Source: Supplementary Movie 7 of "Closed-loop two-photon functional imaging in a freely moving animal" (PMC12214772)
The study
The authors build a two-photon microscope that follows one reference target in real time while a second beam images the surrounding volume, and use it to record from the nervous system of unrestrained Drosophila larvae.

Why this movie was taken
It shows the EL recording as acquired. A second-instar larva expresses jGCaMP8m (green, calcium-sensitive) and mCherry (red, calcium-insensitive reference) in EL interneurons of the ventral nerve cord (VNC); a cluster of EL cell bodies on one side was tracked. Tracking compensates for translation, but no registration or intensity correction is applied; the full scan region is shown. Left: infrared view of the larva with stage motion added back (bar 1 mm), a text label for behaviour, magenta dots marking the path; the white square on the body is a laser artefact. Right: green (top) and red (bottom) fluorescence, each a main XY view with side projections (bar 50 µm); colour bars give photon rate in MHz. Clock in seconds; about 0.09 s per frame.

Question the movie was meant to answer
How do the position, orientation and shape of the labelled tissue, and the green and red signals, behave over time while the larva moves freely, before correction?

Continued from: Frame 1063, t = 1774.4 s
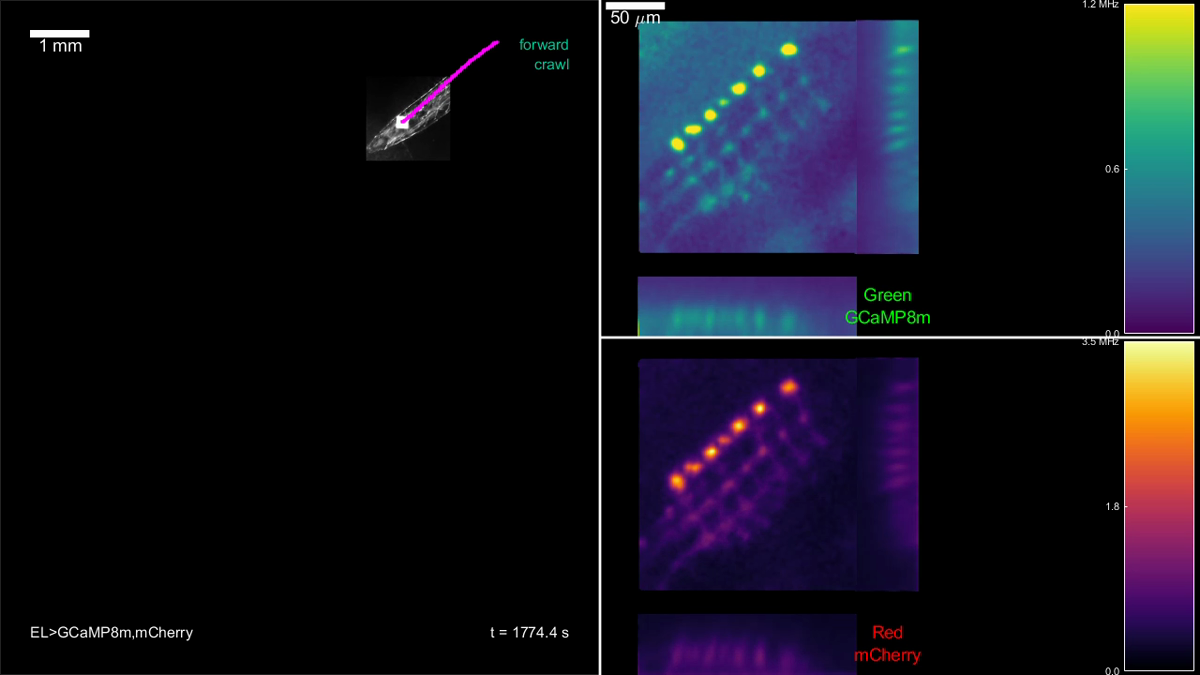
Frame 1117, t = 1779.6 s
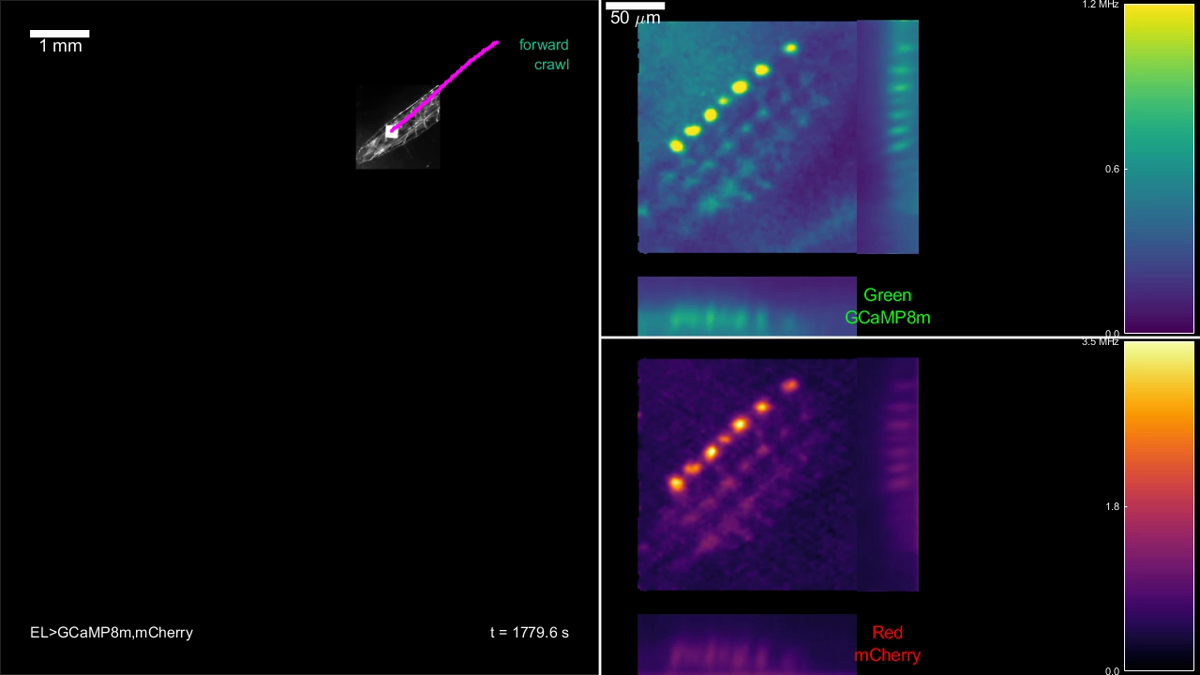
The EL population completes another tail-to-head wave, with the nerve cord deforming in step. The previous wave is still at the head end at 1774.9 s. jGCaMP8m facing the penultimate to fourth clusters from the tail then rises from 1777.2 s, peaks at about 1777.7 s while mCherry there changes less, and collapses by 1779.1 s as head-end neuropil brightens. This peak follows the one at 1773.0–1773.5 s by 4 to 5 s, so recruitment repeats but not at a fixed 3 s period.

The soma row is longest at about 1776.3 s, shortens by about 5% by 1778.6 s, then stretches again. Compression thus accompanies tail-side activity and is greatest about a second after its peak, probably as the contracting body wall pushes the cord. The larva gains about 0.2 mm, mostly late.

The head-end rise begins by 1779.1 s, before mCherry outside the cord increases, so it is at least partly calcium. By 1779.6 s mCherry also brightens there and outside the cord, as at 1770.2 s, while the lattice blurs, so its final level is less certain. Between 1775.8 and 1778.1 s head-end neuropil had dimmed in both channels, and the last tail-end soma swells and shrinks in both, indicating roll or depth shifts.

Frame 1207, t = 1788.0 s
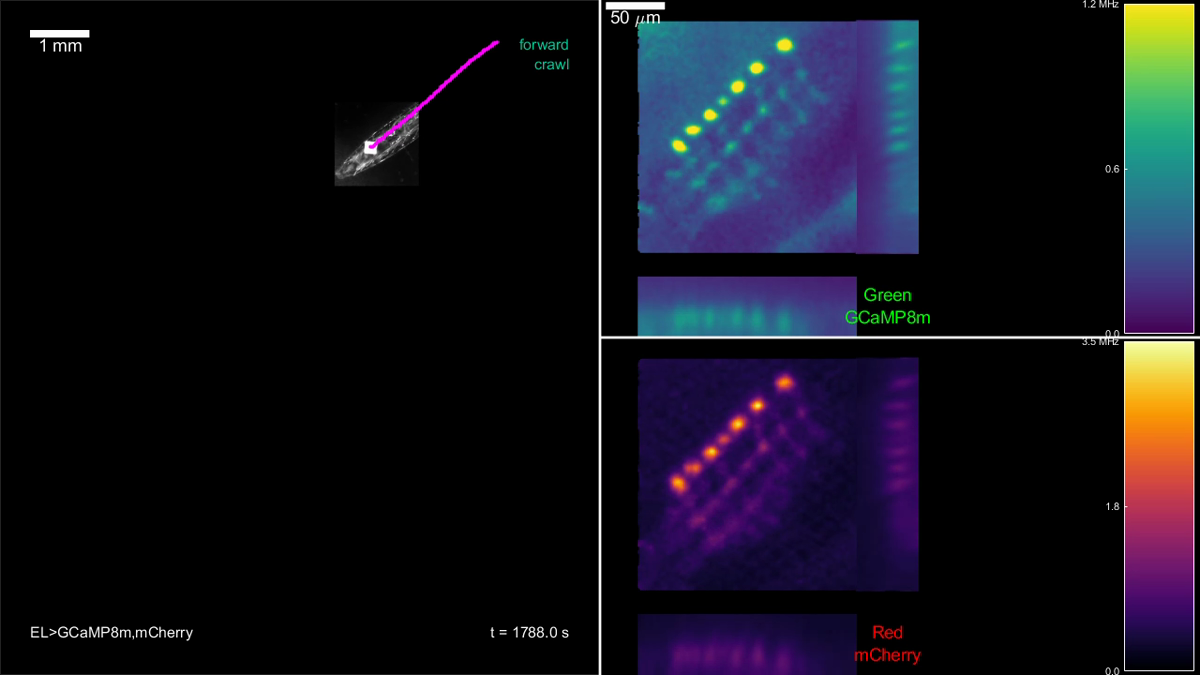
The EL population fires in three tail-to-head waves at close to stride rhythm. jGCaMP8m facing the penultimate to fourth clusters from the tail peaks at about 1780.5–1781.0, 1784.2–1784.7 and 1787.0 s, each time while mCherry there rises by only about 10–15%. After the first two peaks the tail side goes dim and head-end neuropil brightens, at about 1782.4 and 1785.6 s, and by 1788.0 s activity has evened out as the third wave moves headward. The intervals are about 3 s, slightly shorter than in the preceding cycle. In the second wave the fourth segment is brightest at 1784.7 s as the third and penultimate are already fading, which resolves the headward step.

The cord deforms alongside: the soma row shortens by 4–5% in each wave, for example from its longest near 1783.3 s to about 94 µm by 1785.2 s as the last tail-end soma swells in both channels, then re-extends. The diffuse green band also comes and goes, so neighbouring tissue probably slides with the strides. The larva gains about 0.45 mm headward.

mCherry outside the cord stays raised until about 1780.5 s and then falls back, so brightness in the first second of this interval was partly optical.

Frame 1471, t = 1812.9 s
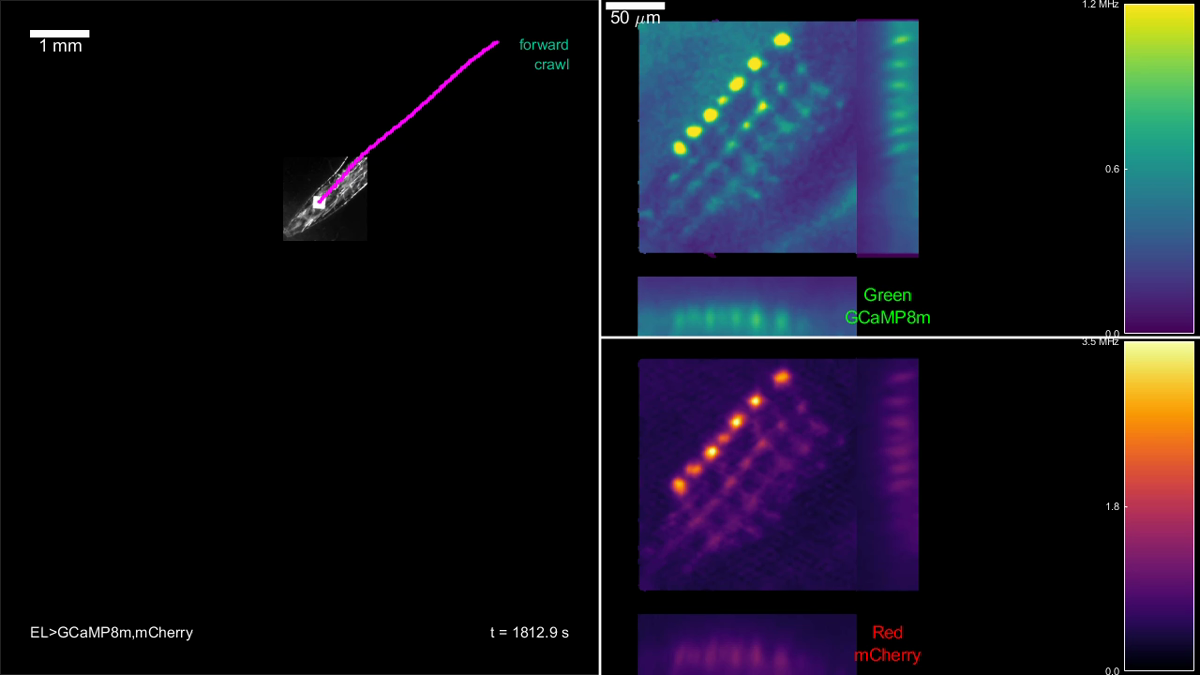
The larva sustains a steady forward crawl, gaining about 1.25 mm in 25 s at much the same pace as before, and EL neurons fire in eight tail-to-head waves. jGCaMP8m in neuropil facing the penultimate to fourth clusters from the tail peaks at about 1791.3, 1794.5, 1797.4, 1800.6, 1803.9, 1807.5 and 1810.3 s and again now, with the brightest varicosities facing the third and fourth clusters. After most peaks the tail side goes dim and head-end neuropil brightens about 1.4 s later. mCherry at the same sites rises by only about 10–20%, so calcium is the main cause, although focus adds to it. The intervals are 2.5–4 s, longest when the larva nearly stops, near 1790 and 1806 s.

The soma row shortens during tail-side activity and re-extends as activity reaches the head, by about 3% in most waves and over 5% near 1808 s. It steepens by about 3° in both channels while the body and path also steepen, so the larva is probably steering gently. Its length at the end is within this usual range.

The long headward neurites are also clearer now in both channels, so slight roll or depth change continues beside the waves.

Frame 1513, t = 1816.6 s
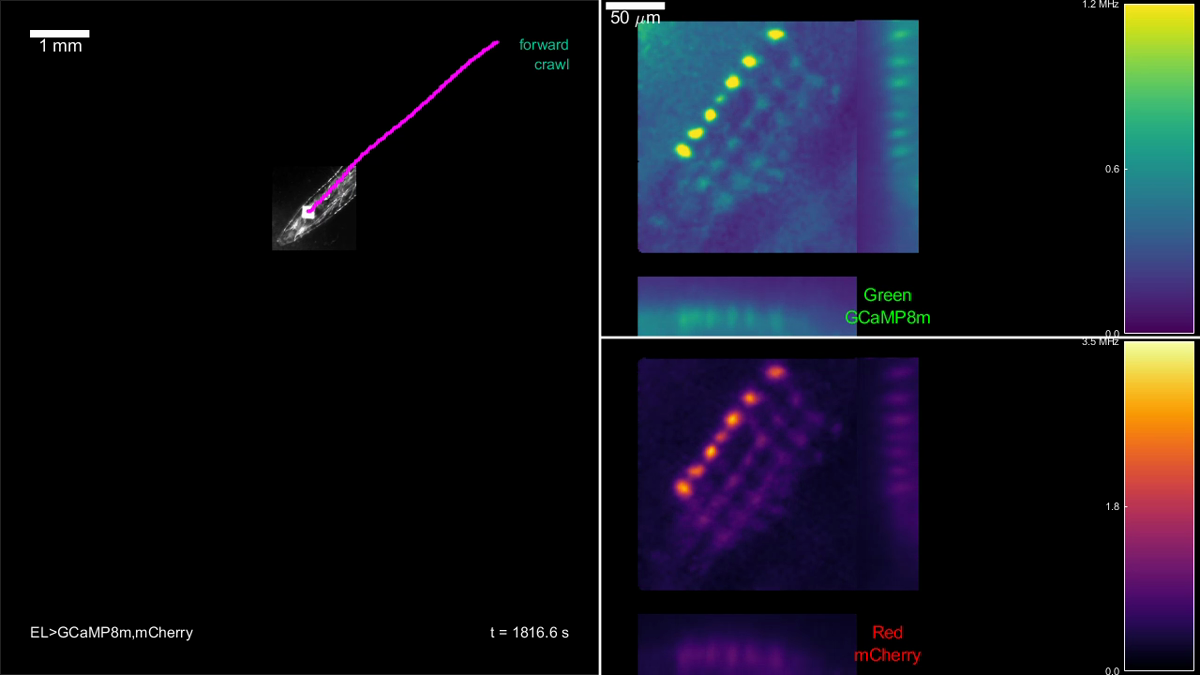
The EL wave seen at its tail-side peak runs to the head, and another crosses the cord after it. The jGCaMP8m-bright varicosities facing the third and fourth clusters from the tail dim within about 0.9 s, while head-end neuropil brightens from 1813.3 s and is brightest by 1814.2 s. From about 1815.2 s the tail-side segments rise again and peak at 1815.6 s. They are dim by 1816.6 s, when head-end neuropil is again the brightest. The two tail-side peaks lie about 2.8 s apart, close to the earlier 3 s interval and plausible for one stride. Tail to head takes 1–1.4 s, so at these samples the wave crosses several segments between views.

mCherry also brightens between 1814.7 and 1815.7 s, by about 20% at the near-side site and much more on the far side, and then fades in both channels, so roll or depth inflates part of the second rise.

The nerve cord deforms with the wave: the soma row is longest near 1815.2 s and shortens by about 2% by 1816.1 s, when tail-end somata blur in both channels. At 1816.6 s the row is 4–5° steeper than at the start. The larva gains about 0.25 mm headward.

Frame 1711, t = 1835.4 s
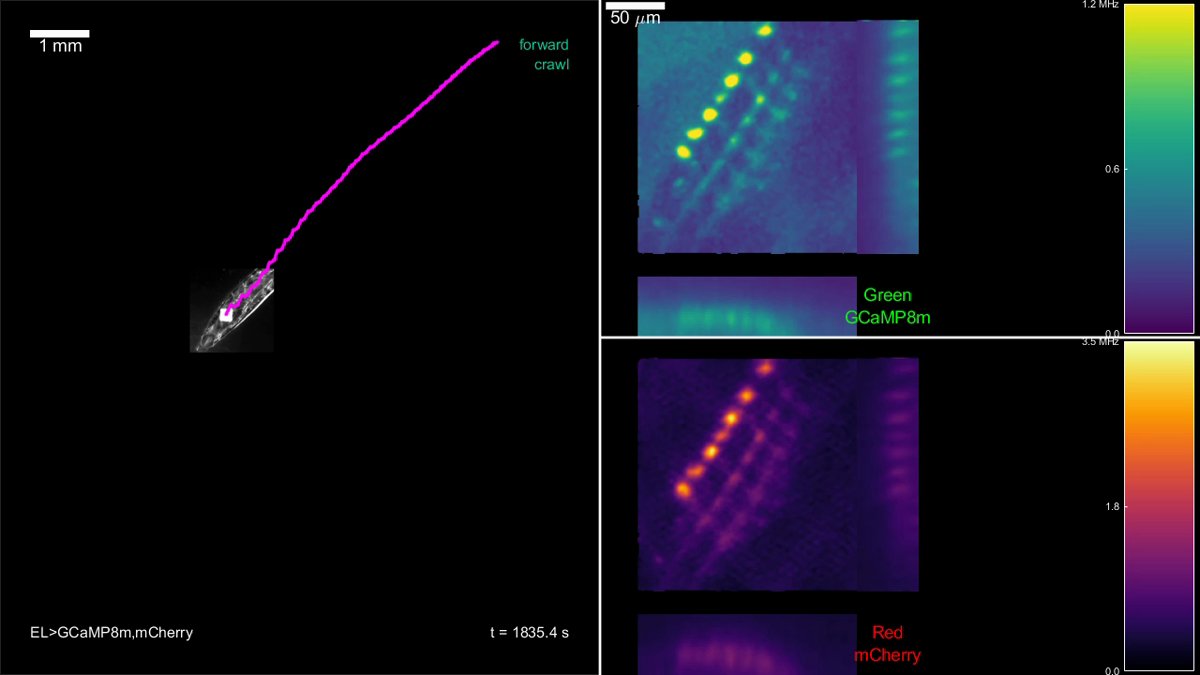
The larva has sped up, gaining about 2.2 mm headward in 19 s, and EL waves come faster. The pace rises from roughly 0.09 to about 0.15 mm/s, fastest around 1828–1832 s, and the path becomes more scalloped as the cord surges and pauses within each stride. Tail-side jGCaMP8m peaks at about 1818.0, 1820.3, 1822.6, 1825.0, 1826.9, 1828.7, 1831.5 and 1833.4 s and again now, so the interval shortens from about 2.8 s before to about 2 s. In other work larvae adjust crawling frequency mostly through the time between waves (PMC10409504). Speed rises more than frequency, so each stride also carries the larva farther.

The waves are harder to follow to the head here. Around 1828–1831 s tail-side signals overlap from one wave to the next, and later head-end mCherry drops to about 60%, so weak head-end jGCaMP8m there is not silence. The tailmost neuropil brightens in both channels near 1827 s, so roll contributes.

The cord is compressed during the sprint: the soma row averages about 94 µm between 1825 and 1835 s, some 3–4% below its earlier mean, with a minimum of 92 µm near 1831 s. It turns by 4–5°, mostly by 1826.0 s.

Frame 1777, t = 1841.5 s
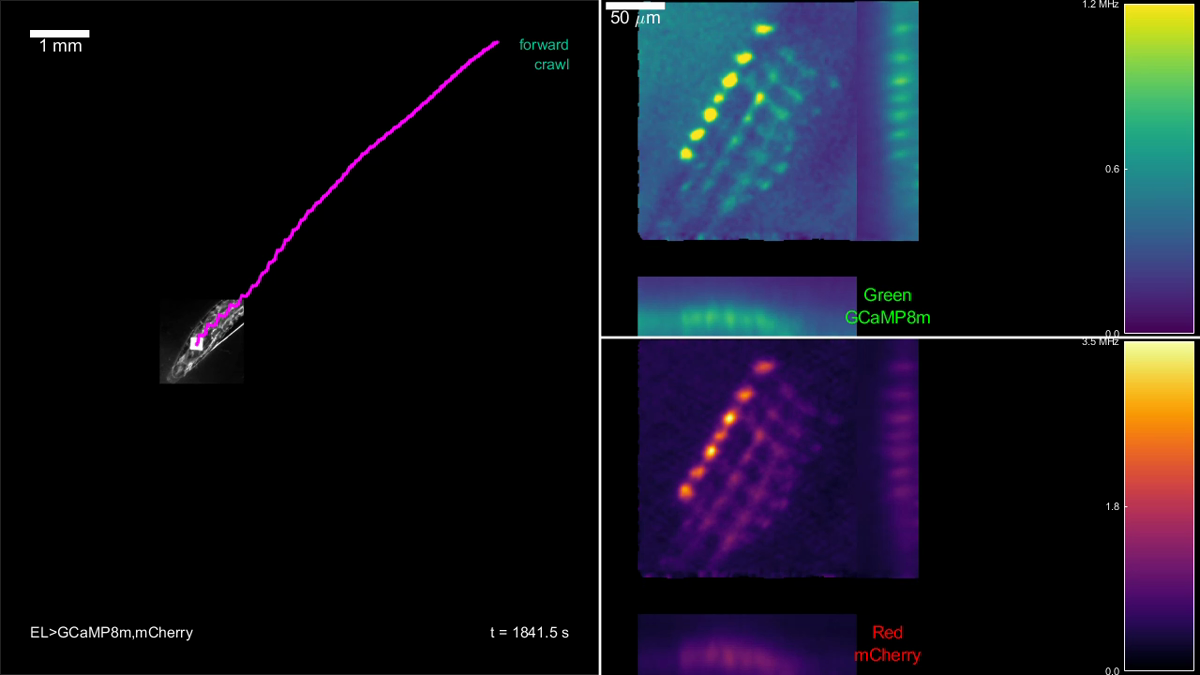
EL neurons fire in three more tail-to-head cycles as fast forward crawling continues. jGCaMP8m facing the penultimate to fourth clusters from the tail dims by 1836.7 s as head-end neuropil brightens. It rises modestly at 1837.2 s, strongly at 1839.0–1839.5 s and again now, with dim phases near 1838.1–1838.6 and 1840.4 s. The peaks are about 2 s apart, quicker than the 3 s rhythm of slower crawling. At the strong peaks jGCaMP8m reaches about 1.5–1.8 times its usual level while mCherry rises by at most about 20%, so calcium is the main cause; the 1837.2 s rise is smaller and less certain, because mCherry recovers with it.

The cord moves within each cycle. The soma row shortens by 2% or so with each wave and recovers, and the shifts are largest at 1838.1–1838.6 s, when it steepens briefly by about 4° and the head-end lattice dims and blurs in both channels. Far-side varicosities later return in both, confirming their earlier loss was roll or depth. Diffuse green beside the tail end, absent in mCherry, comes and goes, as if neighbouring tissue slides with each stride.

The larva gains about 0.7 mm headward, slightly slower than before.

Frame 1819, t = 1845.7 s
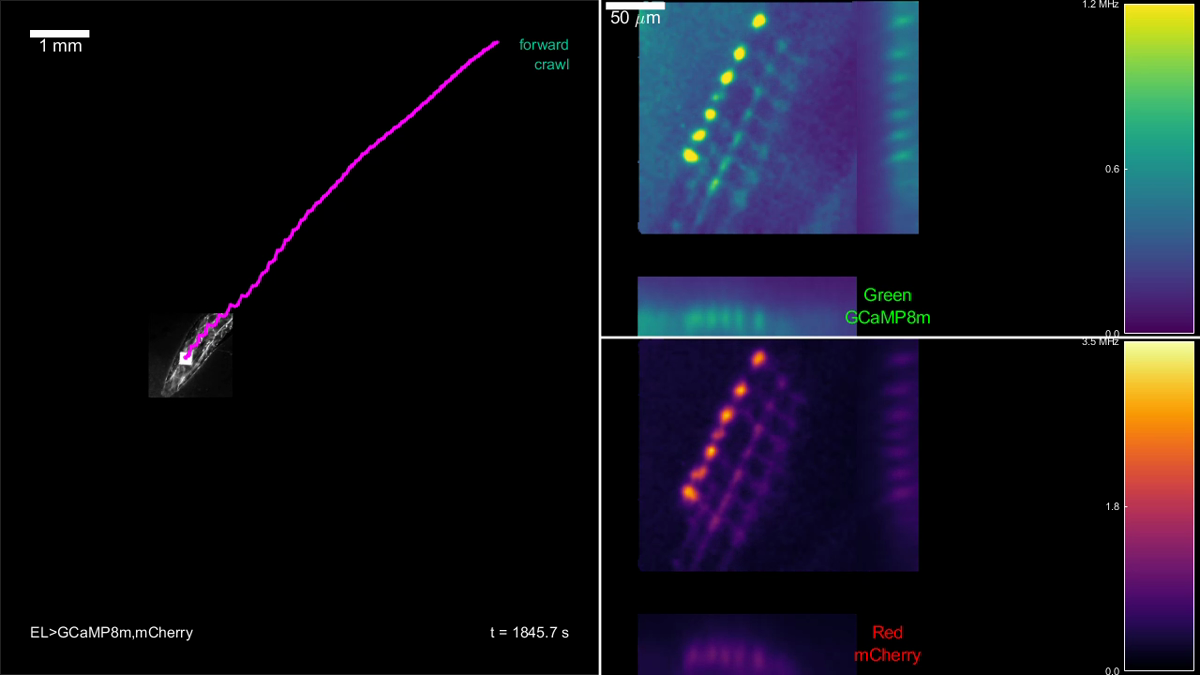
EL activity completes another tail-to-head wave, here resolved segment by segment. The previous wave leaves the tail side by 1842.3 s. jGCaMP8m then rises again facing the penultimate to fourth clusters from the tail, peaks at 1843.7–1844.2 s, is highest facing the fifth at 1844.7 s, and moves to the headmost neuropil, which climbs to about twice its usual level by 1845.7 s while the tail side falls dim. mCherry at the headmost site rises by only about 10–20%, so calcium is the main cause, although sharper focus may contribute. The tail-side peaks are about 2.6 s apart, longer than the 2 s interval of the sprint, which fits the slower pace.

The nerve cord rolls or changes depth meanwhile: far-side elements fade in both channels, the lattice narrows and the long neurites sharpen. The soma row shortens by about 2% at 1842.3 s, re-extends, shortens again with the new wave, and ends longer and about 4–5° steeper. The larva gains only about 0.3 mm headward, so crawling has slowed.

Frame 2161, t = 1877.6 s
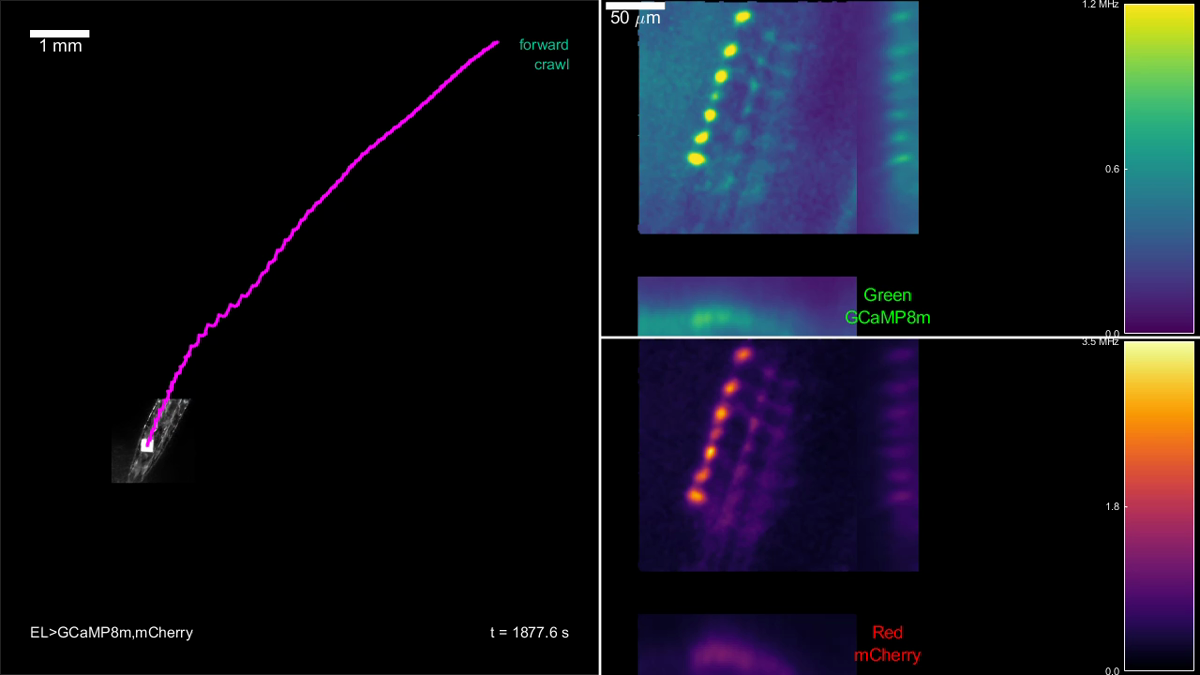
The larva keeps crawling forward while steering, and EL waves continue at a slower rhythm. It gains about 1.6 mm headward in 32 s, at roughly 0.04 mm/s until about 1861 s and 0.05–0.06 mm/s afterward. Tail-side jGCaMP8m peaks at about 1847.3, 1852.3, 1855.7, 1861.0, 1863.9, 1867.1, 1870.4, 1873.0 and 1876.0 s, so intervals of 3–5 s settle to about 3 s. Most are followed by a head-end rise, much stronger than mCherry there: headmost neuropil dims after the first wave, then flares again near 1848.9 s. The longest gaps include near-stops at about 1850 and 1858.5 s; at the second the front of the body is drawn in and tail-side neuropil goes quiet until crawling resumes.

The path bends and the soma row steepens by about 9°, including a step of some 4–5° near 1870–1871 s when the row itself visibly bends. Its length swings between about 93 and 101 µm with the strides and ends near where it began.

In the cross-cord projections the labelled tissue appears as an arch in both channels, as expected when an oblique row is viewed across. The diffuse green band returns at times without mCherry, consistent with non-neural tissue sliding past.

